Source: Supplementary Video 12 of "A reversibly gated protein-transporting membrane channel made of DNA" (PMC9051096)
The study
The authors build a large channel out of folded DNA (DNA origami), a flat square plate with a square opening and a hinged lid designed to be opened and closed by added DNA strands. Cholesterol tags on the plate are meant to anchor it in lipid membranes. They test it on giant unilamellar vesicles (GUVs), cell-free lipid sacs made of POPC and filled with sucrose solution.

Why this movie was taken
It is a control in the protein-influx assay. GUVs sit in a solution of GFP (green, about 2 µM, added outside the vesicles) with about 20 nM dye-labelled channel (red; Cy5 in the GFP assay). The channel here is the closed-lid version without cholesterol tags. Confocal imaging, 40x objective, 37 °C, vesicles settled on the slide bottom. Single panel, 13 frames; the printed clock (hh:mm) runs from 00:00 to 03:00, so about 15 min per frame if evenly spaced. A white scale bar is drawn; its length is not stated.

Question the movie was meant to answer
Where are the red channel signal and the green GFP signal relative to the vesicles, and does either change over 3 h?

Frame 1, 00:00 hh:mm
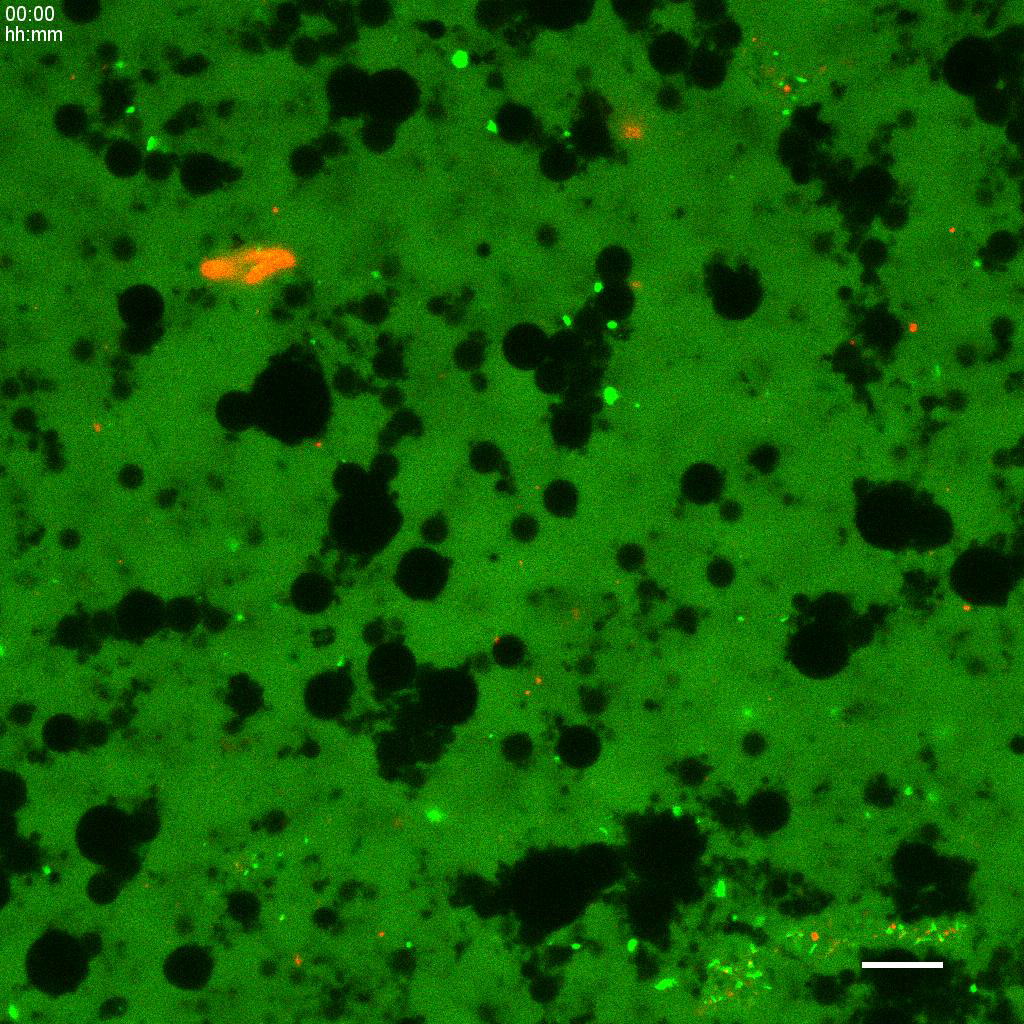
The POPC vesicles are sealed sacs whose bilayers block a folded protein of about 27 kDa, so GFP added outside should enter only through a large pore or a membrane defect. The DNA channel is meant to be that pore, but DNA is highly charged and hydrophilic and does not readily enter a lipid core. Cholesterol tags are designed to supply the grip, and this version lacks them and also has its lid closed. The control therefore asks whether vesicles stay GFP-tight for 3 h when channel is present but has no designed anchor.

At the start the vesicles are intact barriers: GFP fills the surrounding solution while their lumens, single or clustered, stay dark. Some small vesicles look greyer, probably because out-of-focus external GFP adds to their signal, so this is not evidence of leakage. The membranes carry no continuous Cy5 rim, as expected without anchors. The resolvable Cy5 signal sits in scattered specks, a patch of mixed Cy5 and GFP spots among the clusters and one large elongated body, probably aggregated channel or channel stuck to debris; a few specks touch vesicles, which could be chance contact. A faint, even Cy5-channel signal also fills the solution and falls away inside the vesicles; it could be dispersed channel kept outside or a little GFP bleed-through. Bright GFP spots between vesicles are probably protein aggregates or GFP adsorbed to lipid debris.

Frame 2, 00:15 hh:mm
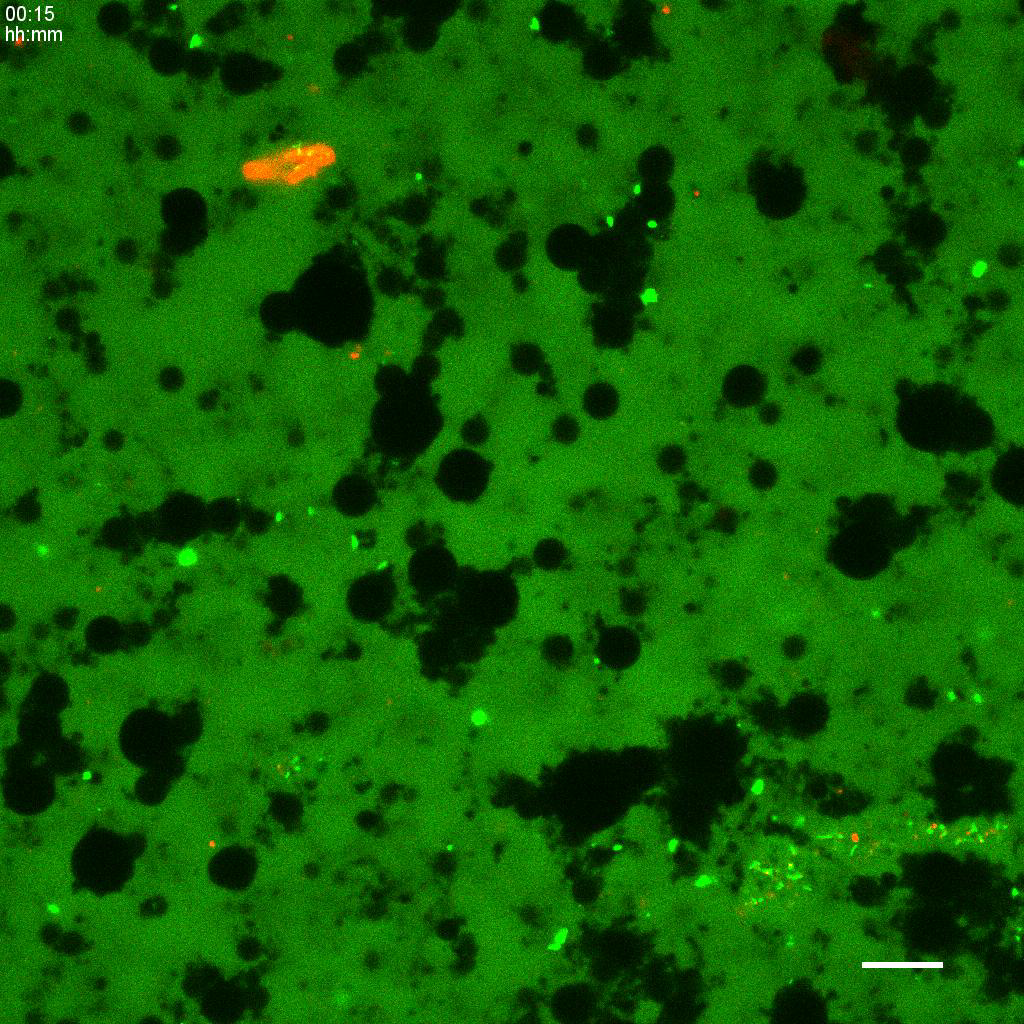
The bilayers are still holding GFP out after 15 min: single and clustered vesicles keep dark lumens against bright surrounding solution. Because GFP crosses a vesicle's width by free diffusion within seconds, the membrane must be what limits entry. A large vesicle with only one pore might still fill slowly, so the later frames matter.

The vesicles, their clusters and the large Cy5 body keep their relative positions although the whole field has shifted, so they have probably settled together and the sample or stage drifted.

The channel still forms no Cy5 rim. The specks that lay on or beside one small vesicle are no longer seen there, which supports chance contact rather than stable anchoring, though they may only have left the focal plane. Faint, diffuse Cy5 now overlies a vesicle cluster near the field's edge and one small dark vesicle, most likely out-of-focus aggregate; GFP is not brightening there, so this is not evidence of a working pore.

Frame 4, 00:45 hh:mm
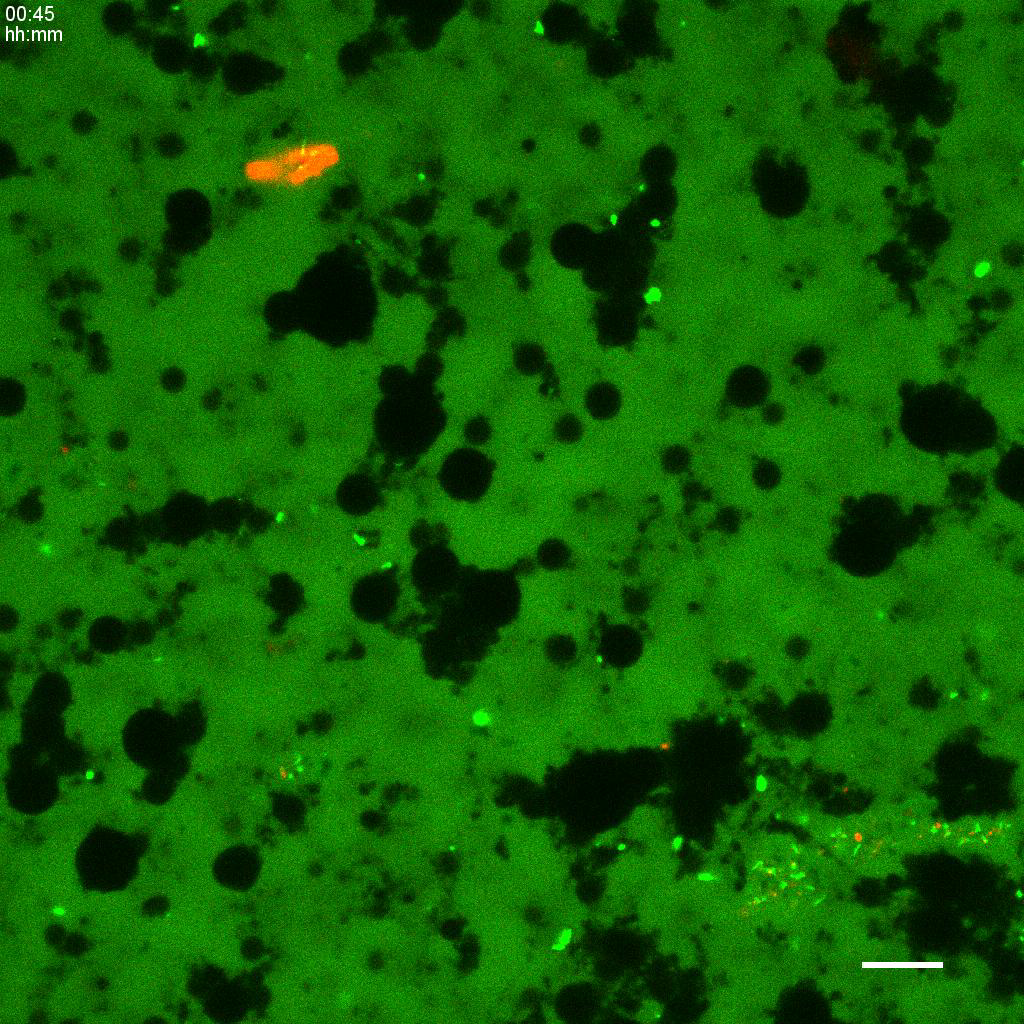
The bilayers still exclude GFP at 45 min: the lumens of single and clustered vesicles remain as dark as before, with no vesicle visibly filling. Even slow filling through a few pores would be expected to show as a gradual rise, so this longer hold weakens that possibility without excluding a very slow leak.

The Cy5-labelled channel still forms no rim. Its loose specks come and go, and fewer are in view than at 00:15: one beside a large vesicle is gone by 00:30, another appears against a vesicle cluster at 00:30 and is gone by 00:45, and the faint Cy5 over one small vesicle has also faded. These are probably aggregates diffusing through the focal plane. The mixed Cy5 and GFP patch among the clusters, by contrast, keeps its place. One speck has stayed since 00:30 in the cleft between two large vesicle clusters, where it may be trapped or stuck; the lumens beside it stay dark, so residence at the lipid is not producing detectable GFP entry. The diffuse Cy5 over the edge cluster also persists without GFP filling.

A GFP spot held in the notch between two vesicles of one cluster's upper arm has shrunk and dimmed by 00:45, so that aggregate is probably shifting or leaving focus.

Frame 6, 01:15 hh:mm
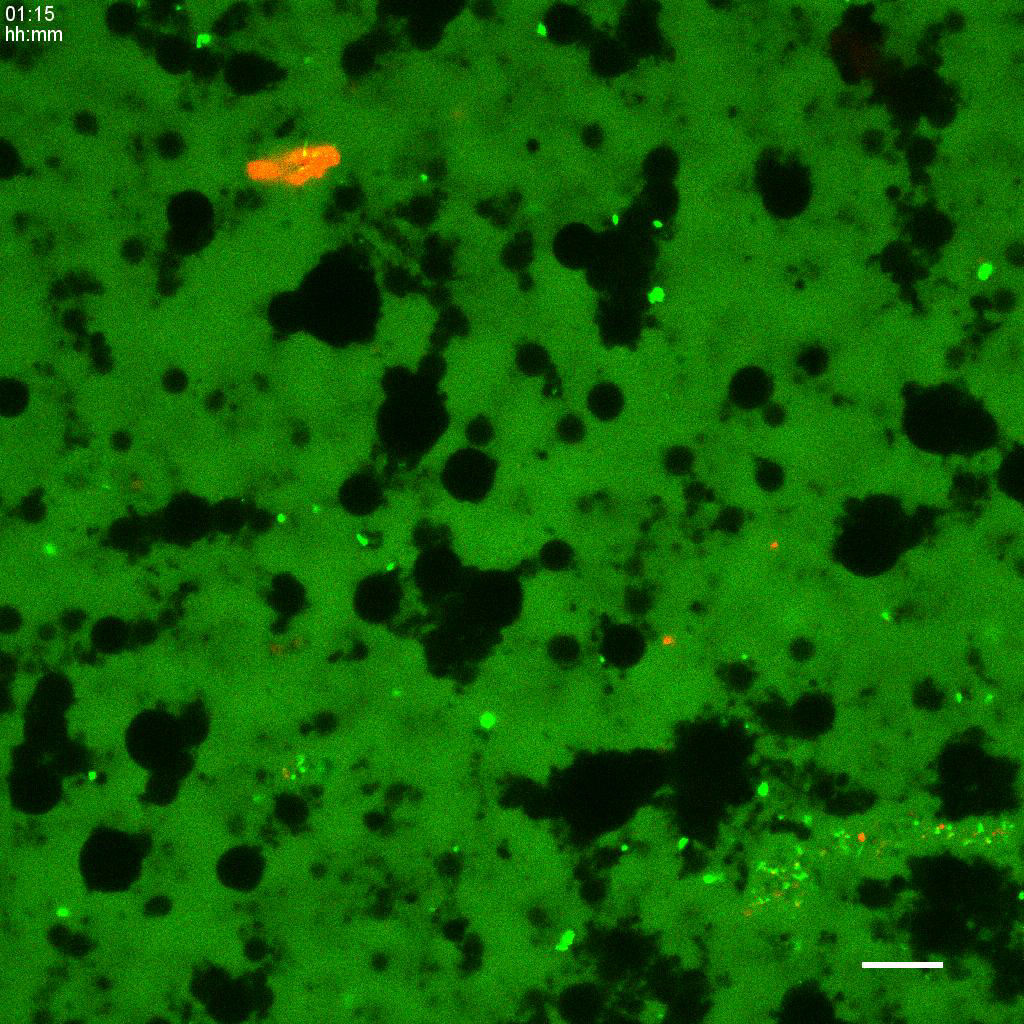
The bilayers still keep GFP out at 01:15. Vesicles large and small hold dark lumens, and none has burst or filled since 00:45, which further limits any slow leak through defects or rare pores.

The Cy5 speck in the cleft between the two large clusters is gone by 01:00, leaving at most a faint trace, so its contact with lipid was probably weak and reversible, although it may have slipped out of focus. Other specks appear in open solution: one near a small round vesicle at 01:00 lies closer to its side at 01:15, if it is the same aggregate, but the vesicle stays dark. No membrane has gained a Cy5 rim, as expected for a channel without cholesterol. The specks in the mixed Cy5 and GFP patch keep their places and are probably aggregates stuck to lipid debris or glass, so immobility alone does not show membrane insertion.

The GFP spot in the notch of one cluster's upper arm fades further by 01:00 and is gone by 01:15, with no brightening of the lumens beside it. The aggregate has probably moved off or out of focus as the neighbouring vesicles shifted.

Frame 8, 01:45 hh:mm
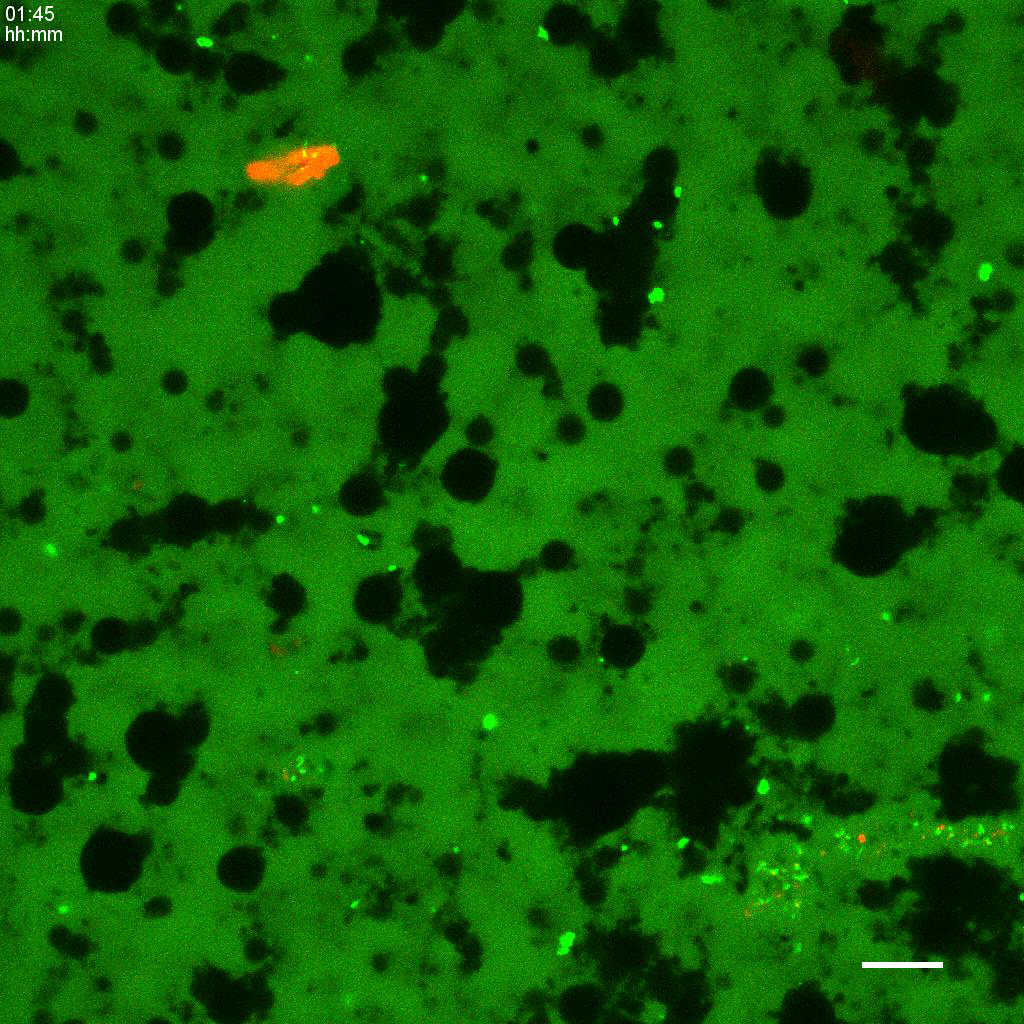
Nearly all bilayers remain closed to GFP at 01:45, but one small vesicle does not survive as a dark compartment. It lies in a small group just beside the large Cy5 body, and between 01:30 and 01:45 its side facing that body goes from about 60% of the outside GFP level to fully outside level, leaving a dark wedge behind. It may have burst, filled suddenly or slid out of the plane, or the remaining vesicle may have changed shape; without a membrane dye these cannot be told apart. Cy5 does not rise there, so nothing shows the channel caused it. The other lumens show no graded rise.

The unanchored channel still shows no Cy5 rim. The speck beside a small round vesicle is gone by 01:30, so that approach probably reflected drifting aggregate rather than docking. Loose specks have become rare, while the speck patch and large body stay in place and two faint fixed Cy5 deposits in open solution have slowly brightened since the start, perhaps by collecting aggregate or settling into focus.

One cluster also rearranges: the vesicles in its upper arm lose the notch between them and a GFP spot appears at their outer edge. Neighbouring vesicles may have slid or pressed together, or a different slice is in focus; fusion cannot be told from these frames. The spot is probably an aggregate caught outside, perhaps the one earlier held in the notch, because the adjoining lumens stay dark.

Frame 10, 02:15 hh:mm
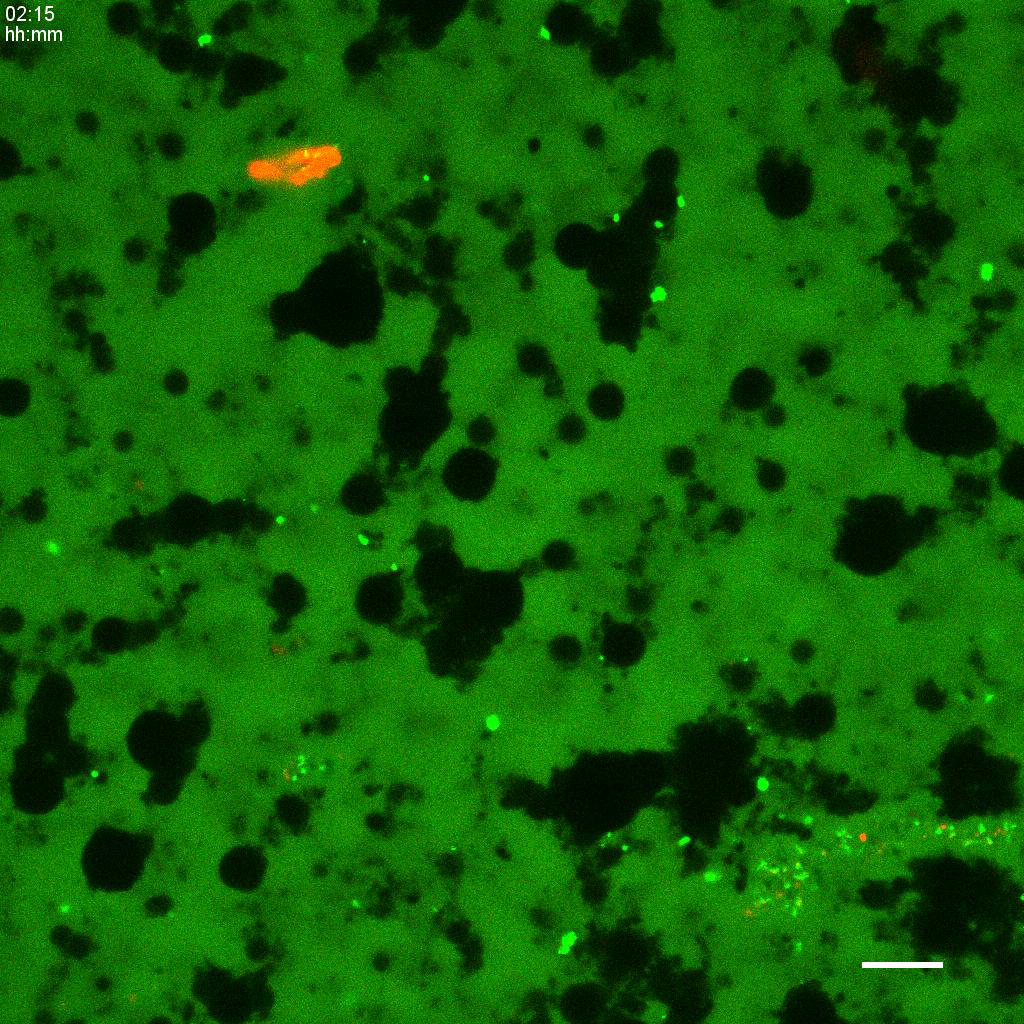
The bilayers remain a closed barrier at 02:15: lumens of single and clustered vesicles stay dark against the GFP solution, and no vesicle has filled or been lost since 01:45. The small vesicle group beside the large Cy5 body keeps its reduced, wedge-like outline, so the loss there was lasting rather than a passing change of focus. With three-quarters of the run gone, any leak in the remaining vesicles must be too slow to see. The unanchored channel still gives no Cy5 rim, and both the Cy5 speck patch among the clusters and the large Cy5 body hold their places, so the channel shows no sign of building up on the membranes.

The cluster whose upper arm shifted by 01:45 keeps its new outline, which fits a lasting resettling. The GFP spot at its edge does not stay fixed: between 02:00 and 02:15 it moves along the vesicle's outer side by about a third of that vesicle's width. It is probably an aggregate loosely held on the surface, or carried as the vesicle turns; the adjoining lumens stay dark. Elsewhere a few small GFP spots in open solution disappear, probably loose aggregates drifting out of the focal plane.

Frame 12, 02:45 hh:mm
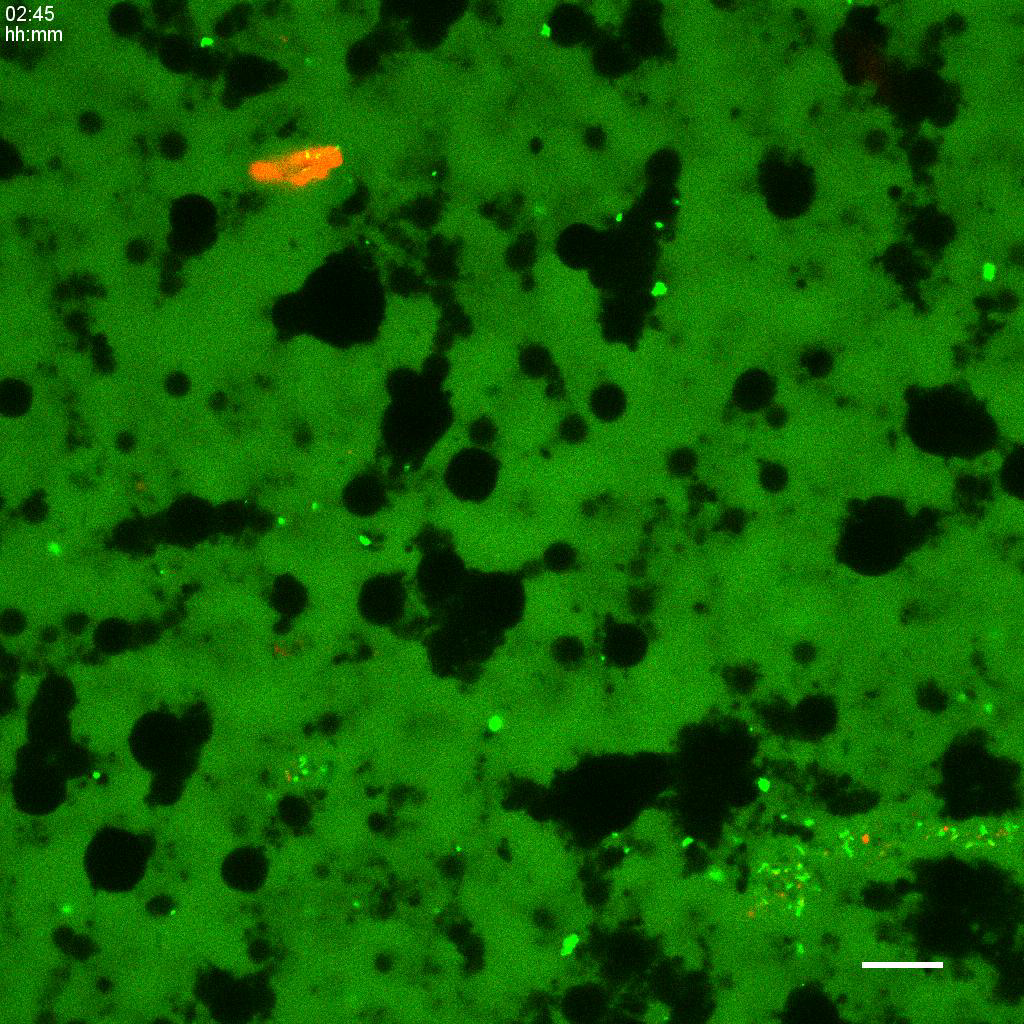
The bilayers still shut GFP out at 02:45: single and clustered vesicles keep dark lumens, and none has filled or burst since 02:15. With one printed interval left before 03:00, this agrees with a lipid barrier that channel without cholesterol tags does not detectably breach, though the closed lid means the dark lumens alone cannot rule out a few inserted channels.

The missing Cy5 rim speaks more directly to binding, and none has formed. A Cy5 speck appears in open solution near a round vesicle at 02:30 and is gone by 02:45, probably an aggregate passing through the focal plane. Such loose specks are now rare compared with the start, so most mobile aggregate has probably settled, stuck or left the imaged plane. The large Cy5 body and the mixed speck patch stay put.

The GFP spot on the shifted cluster's upper arm slides a little further by 02:30 and is smaller and dimmer by 02:45, which fits loose attachment or a tilt partly out of focus. The lumens beside it remain dark, so the lost signal has not visibly gone inside.

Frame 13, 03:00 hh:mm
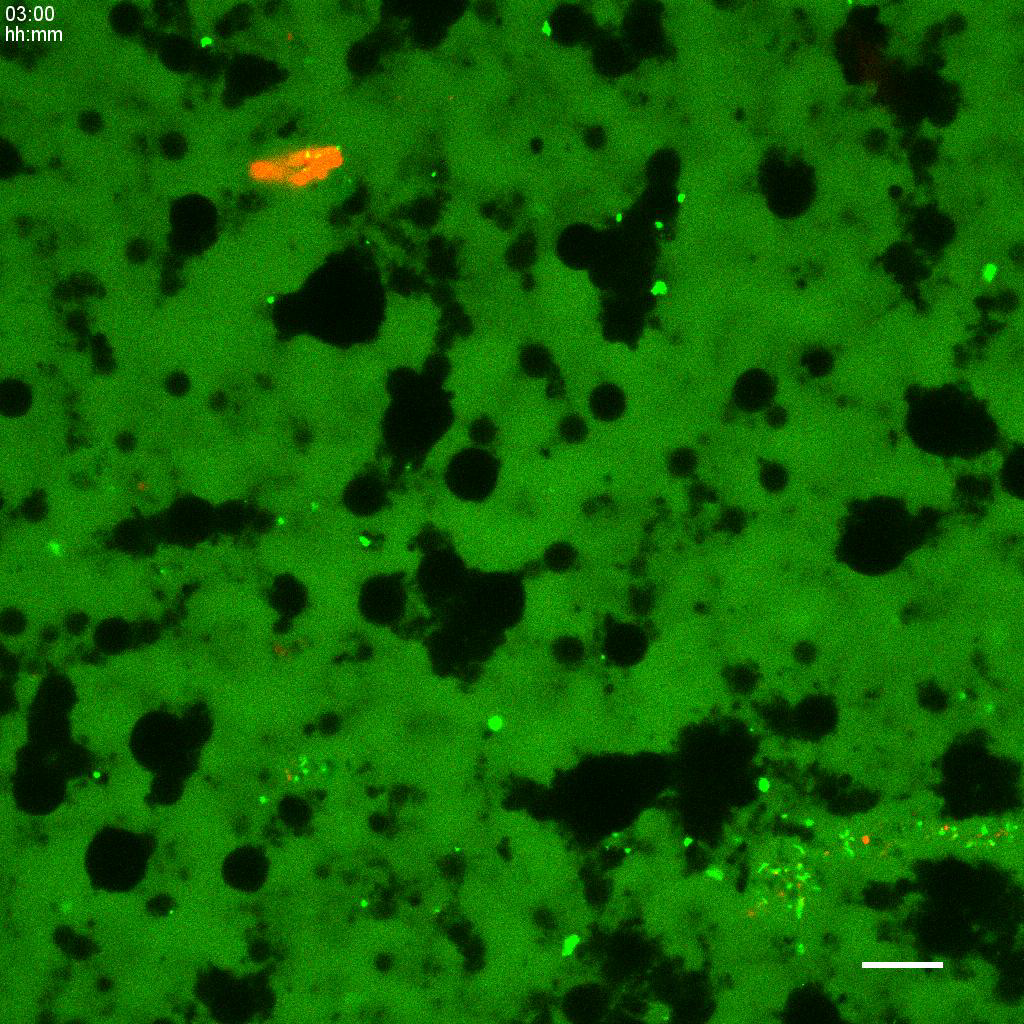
The POPC bilayers end the 3 h run still closed to GFP: single and clustered vesicles keep dark lumens while the surrounding GFP stays bright, so the inward concentration difference persists without visible entry. The only vesicle profile to have given way to GFP is the small one beside the large Cy5 body, reduced since 01:45 and unchanged now. Nor has any membrane gained a Cy5 rim. The resolvable channel signal remains in the large Cy5 body, the speck patch among the clusters, a few small fixed deposits and the faint haze over the edge cluster, consistent with DNA that has little affinity for lipid without cholesterol tags. In other work, plain DNA likewise did not colocalize with GUVs whereas cholesterol-tagged DNA did (PMC8565350). Channel too sparse or dim to resolve is not excluded, and with the lid also closed, the dark lumens alone cannot separate failed insertion from a blocked pore.

The GFP spot on the shifted cluster's upper arm is brighter again, so its dimming at 02:45 was probably tilt or focus, unless a new aggregate has replaced it. Another GFP spot now touches the tapered end of a large vesicle cluster, probably a drifting aggregate; the lumen beside it stays dark.

